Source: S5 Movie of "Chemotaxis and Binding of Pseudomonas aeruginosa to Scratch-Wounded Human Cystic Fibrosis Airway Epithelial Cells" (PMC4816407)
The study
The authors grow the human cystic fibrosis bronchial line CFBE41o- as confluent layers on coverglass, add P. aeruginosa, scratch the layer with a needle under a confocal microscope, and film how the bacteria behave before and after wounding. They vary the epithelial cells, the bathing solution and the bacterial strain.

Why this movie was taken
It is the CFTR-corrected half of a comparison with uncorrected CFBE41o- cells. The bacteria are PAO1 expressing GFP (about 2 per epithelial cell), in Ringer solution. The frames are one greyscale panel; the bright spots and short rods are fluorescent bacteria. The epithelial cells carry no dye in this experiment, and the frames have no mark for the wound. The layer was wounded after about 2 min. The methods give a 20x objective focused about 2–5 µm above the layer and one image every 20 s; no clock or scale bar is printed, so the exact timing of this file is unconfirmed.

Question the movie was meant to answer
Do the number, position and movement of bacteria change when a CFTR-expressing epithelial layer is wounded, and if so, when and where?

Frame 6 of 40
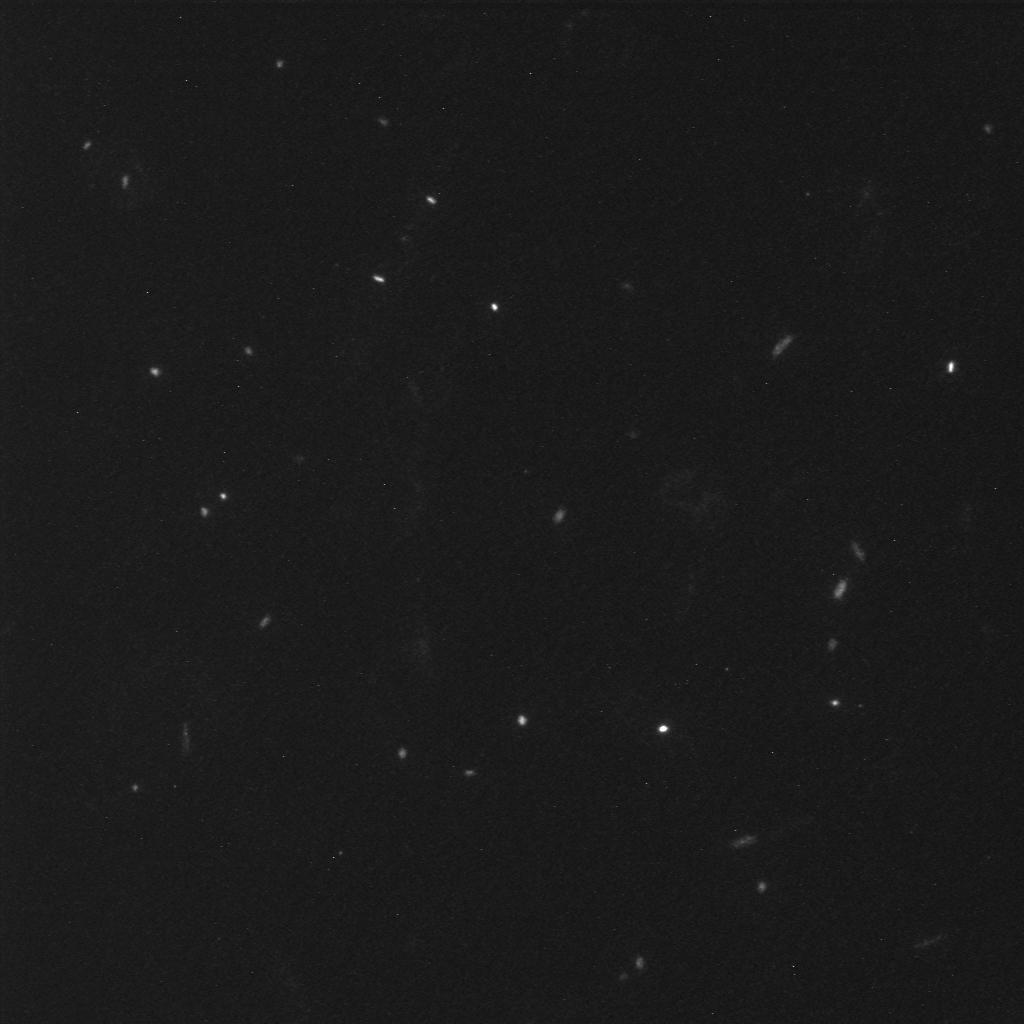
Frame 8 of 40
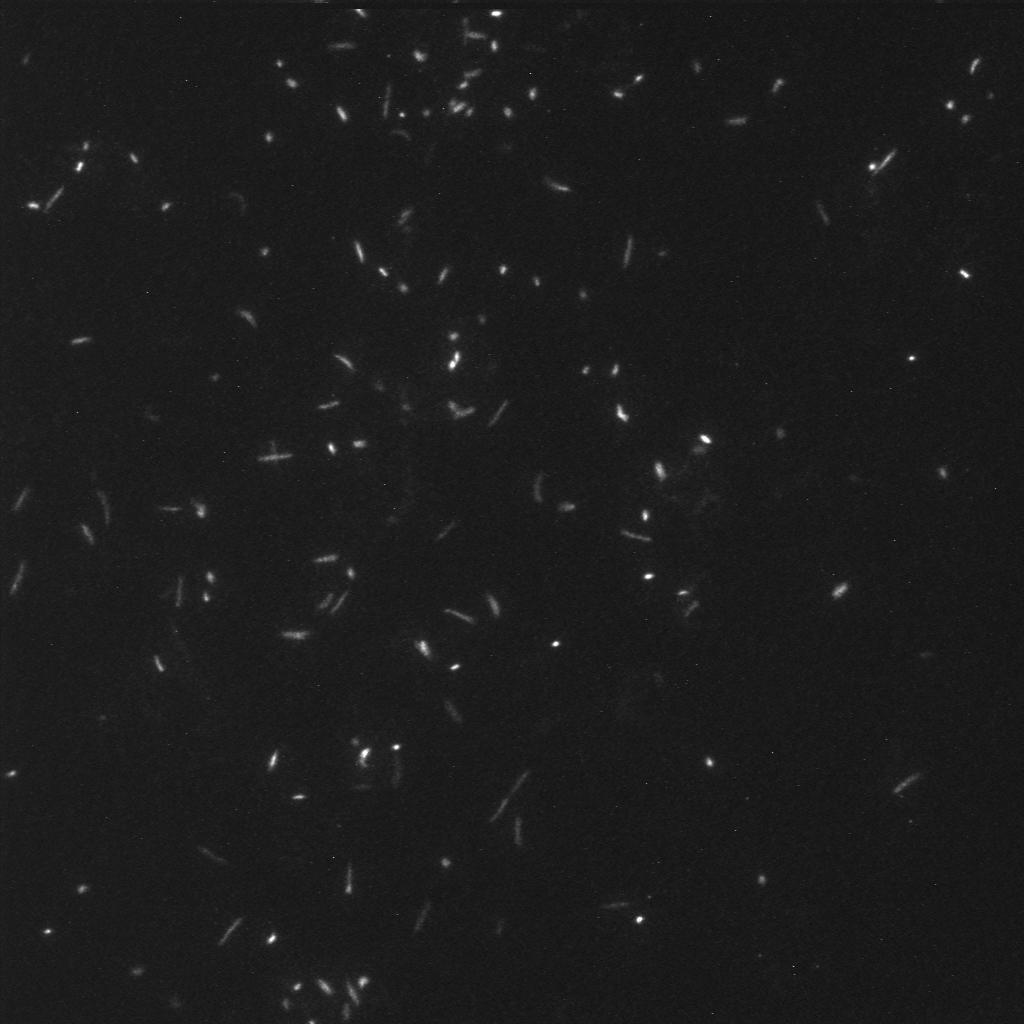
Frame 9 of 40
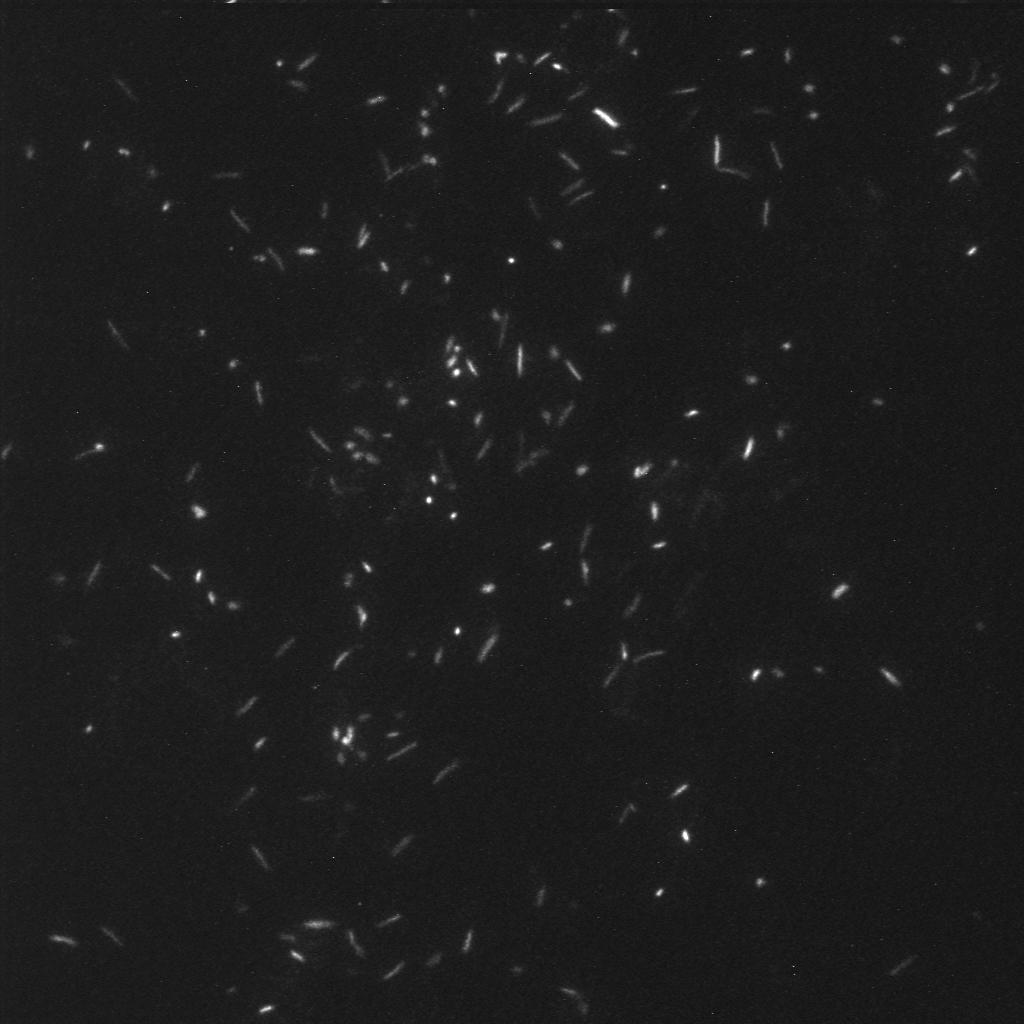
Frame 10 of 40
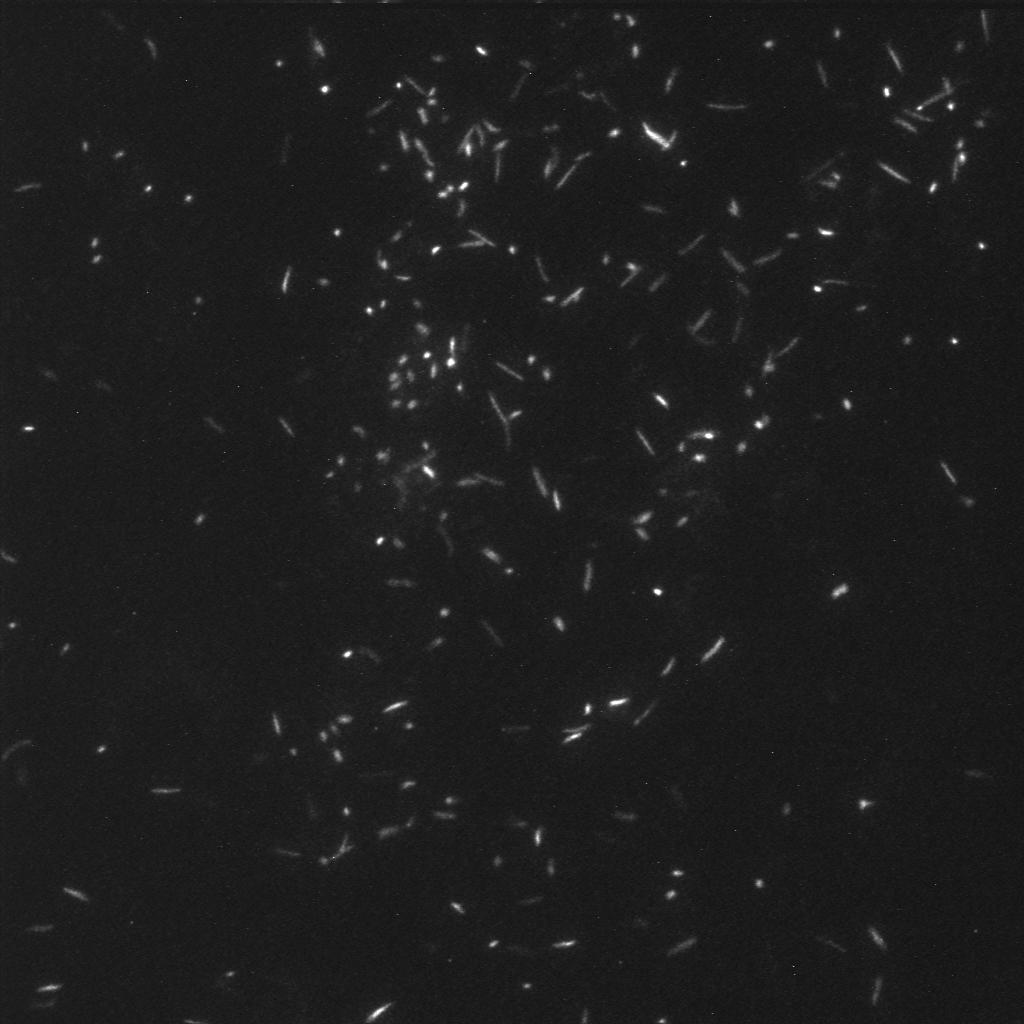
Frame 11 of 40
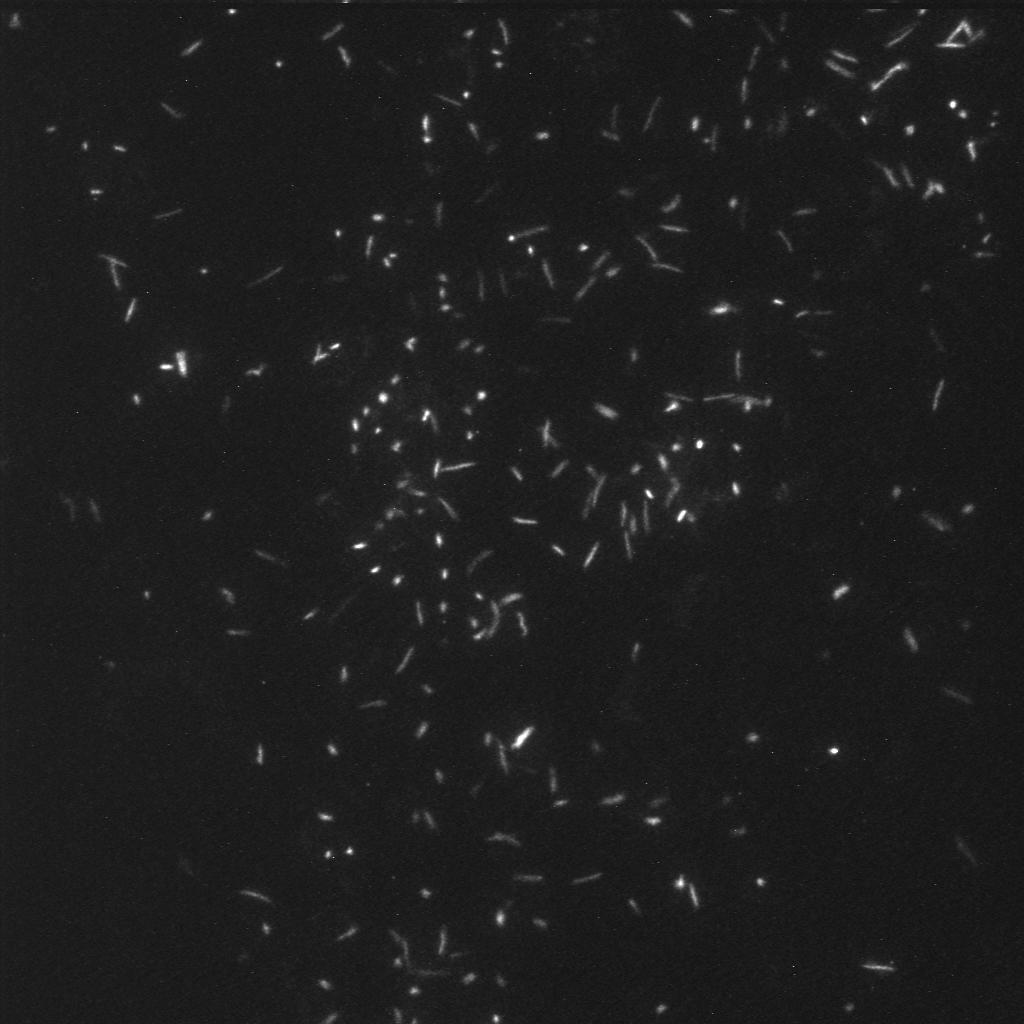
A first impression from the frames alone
A near-passive bacterium acts as a flow tracer and shows slow local fluid during the surge. Seen: a compact bright spot sits almost still in frames 1-4. A matching spot appears well away from it in frame 5, when the layer background changes. It then creeps toward the upper side in ever smaller steps through frames 6-12, about one to a few body lengths per frame. A short rod nearby creeps the same way, more slowly. Meanwhile the number of GFP-expressing bacteria rises about sevenfold and streaks point in many directions. Inference: if this is one barely swimming cell, the needle caused a brief displacement that had largely relaxed before the surge. Slow bulk flow near the layer would then be a poor explanation for the massing, and swimming recruitment a better one. The notes dismissed needle flow mainly from streak directions, so this is a separate test. Identity across frames 4-5 and at frame 8 is uncertain.

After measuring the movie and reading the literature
Slow spots after scratching: one free, one stuck
In one movie, one round bacterium drifts slowly in one direction while swimmers pour in after a scratch, but a second slow bacterium behaves as if stuck to the disturbed cell layer, so the pair cannot show that fluid flow plays no part.

The first reader took two slow objects for nearly passive bacteria reporting slow fluid. Tracking separates them, with one example of each.

Missing tests come first. This movie holds no beads or non-motile cells, its layer is undyed, and frames are at best 20 s apart. Recoil and flow as causes are therefore inferred.

The rod beside the broken line is a poor fluid tracer. In all four frames before the scratch it stays within 1.4 px at one orientation. Between frames 4 and 5 it jumps 35 px with angle and length unchanged, then creeps 9.5, 4.1, 4.5, 5.4 and 2.0 px per frame. A faint layer mark some 50 px away makes a similar jump, 27 px. The other four stuck objects I could follow move only about 7 px, in a shared direction, so a small common shift was present too. The rod lies beside the wound edge of Fig 3B. The simplest account is a bacterium bound to a displaced wound margin. Some results go against a tidy picture: the rod-mark offset changed about 8 px at the jump, the mark is followed cleanly only in frames 5-7, the rod's angle wanders afterwards, and 4 of 6 stuck objects do not creep. Retraction of a sheet from a new edge is known (PMC3167843).

The round spot was never almost still: it moved 12-14 px per frame before the scratch. From frame 5 to 13 it travelled 141 px almost straight, which diffusion would give about 0.5% of the time; for frames 8-13 alone the figure is 1-7%, and frame 14 reverses. Identity is good for frames 5-10 and looser later; the frame 4-5 link is not established, so the claimed needle displacement of this cell cannot be used. No shared drift appeared among other spots.

S13, with the non-flagellated strain, is the nearest available control. Its cells drift together before any wound (resultant 0.95 against 0.30 by chance, 32 links). After its scratch two bright objects move in shrinking steps, one 338 to 88 px per frame. Whether they are single cells or clumps is unknown. Passive transport can thus be large after a scratch, in 1 of 5 other movies opened. Slow flow at one spot in S5 does not generalise.

What survives: in-plane drift near one spot was roughly 0.15-0.4 um/s during the surge. Vertical inflow is untested. That swimming drives the massing rests on the paper's mutants, not on this cell. The text and Figs 3 and 7 report neither recoil nor drift.

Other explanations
A. Spot also stuck to layer or debris. For: it and the rod both creep up the image. Against: 12-14 px steps before the scratch while the rod moved <=1.4 px; later about 4 times the rod's travel. 15%.
B. Different bacteria replacing one another. For: f4-5 unlinked; crowded after f10. Against: low chance rates and constant shape in f5-10. 10-15% for f5-10; 50% or more for f4-5.
C. Pure Brownian motion. For: f8-13 alone is borderline, f14 reverses. Against: p~0.005 over f5-13. 10%.
D. Slow swimming. Not excluded by one track. 15%.
E. Stage or frame shift at f4-5. Supported as a small part: 4 of 4 other stuck objects share about (+4,-6) px. Excluded as the whole cause for rod and D.
F. Rod moved by the needle or by a neighbouring cell rather than by layer recoil. Not excluded; direct imaging of the layer would be needed.
G. Bulk flow causes the massing. For: S13 shows fast passive transport after a scratch. Against: small drift of the one spot here, streaks in many directions (seen by eye), and fliC, che and pct mutants mass little or not at all (paper text). <5% as main cause.

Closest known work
PMC3167843 (opened, passages) is nearest for the rod: epithelial sheets retract from a new free edge over many cell diameters, measured by image velocimetry. Same: layer displacement at a new edge. Differs: enzymatic removal, mouse mammary cells, no bacteria. PMC4816407 (opened, source): same movie, same conclusion that flagellar chemotaxis drives massing, by mutants rather than tracers. PMC6881698 (not opened; abstract): gold nanorods as passive tracers above bacterial swarms. PMC3909247 (not opened; abstract): 3D tracking of P. aeruginosa, no wound. Left as new: only that stuck and free bacteria in one scratch movie report layer motion and fluid drift separately, from one example of each.

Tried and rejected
Population drift in this movie: mean of close pairs near zero, dominated later by stuck cells; gives no support for a shared drift. Mark D after f7: match scores fall to about 0.4 and positions jump in f8-12. Fixed-pattern pixels belong to the detector and cannot report stage motion. S9 cell templates: away from the edge within ~5 px; edge templates shift by up to ~38 px with scores down to 0.63-0.78, and some also moved before the wound was visible, so not used. S4: 1 slow chain over f4-10; two other bright stationary objects were lost at f4 and a third did not move. S12: 23 moving chains, the ones printed lying mostly in dense clusters where greedy linking is unreliable. S10: no moving chain, but my 14 px step limit would miss faster drift. A wider test of f4-5 jump size against distance from the wound was not run; only the objects listed were followed.

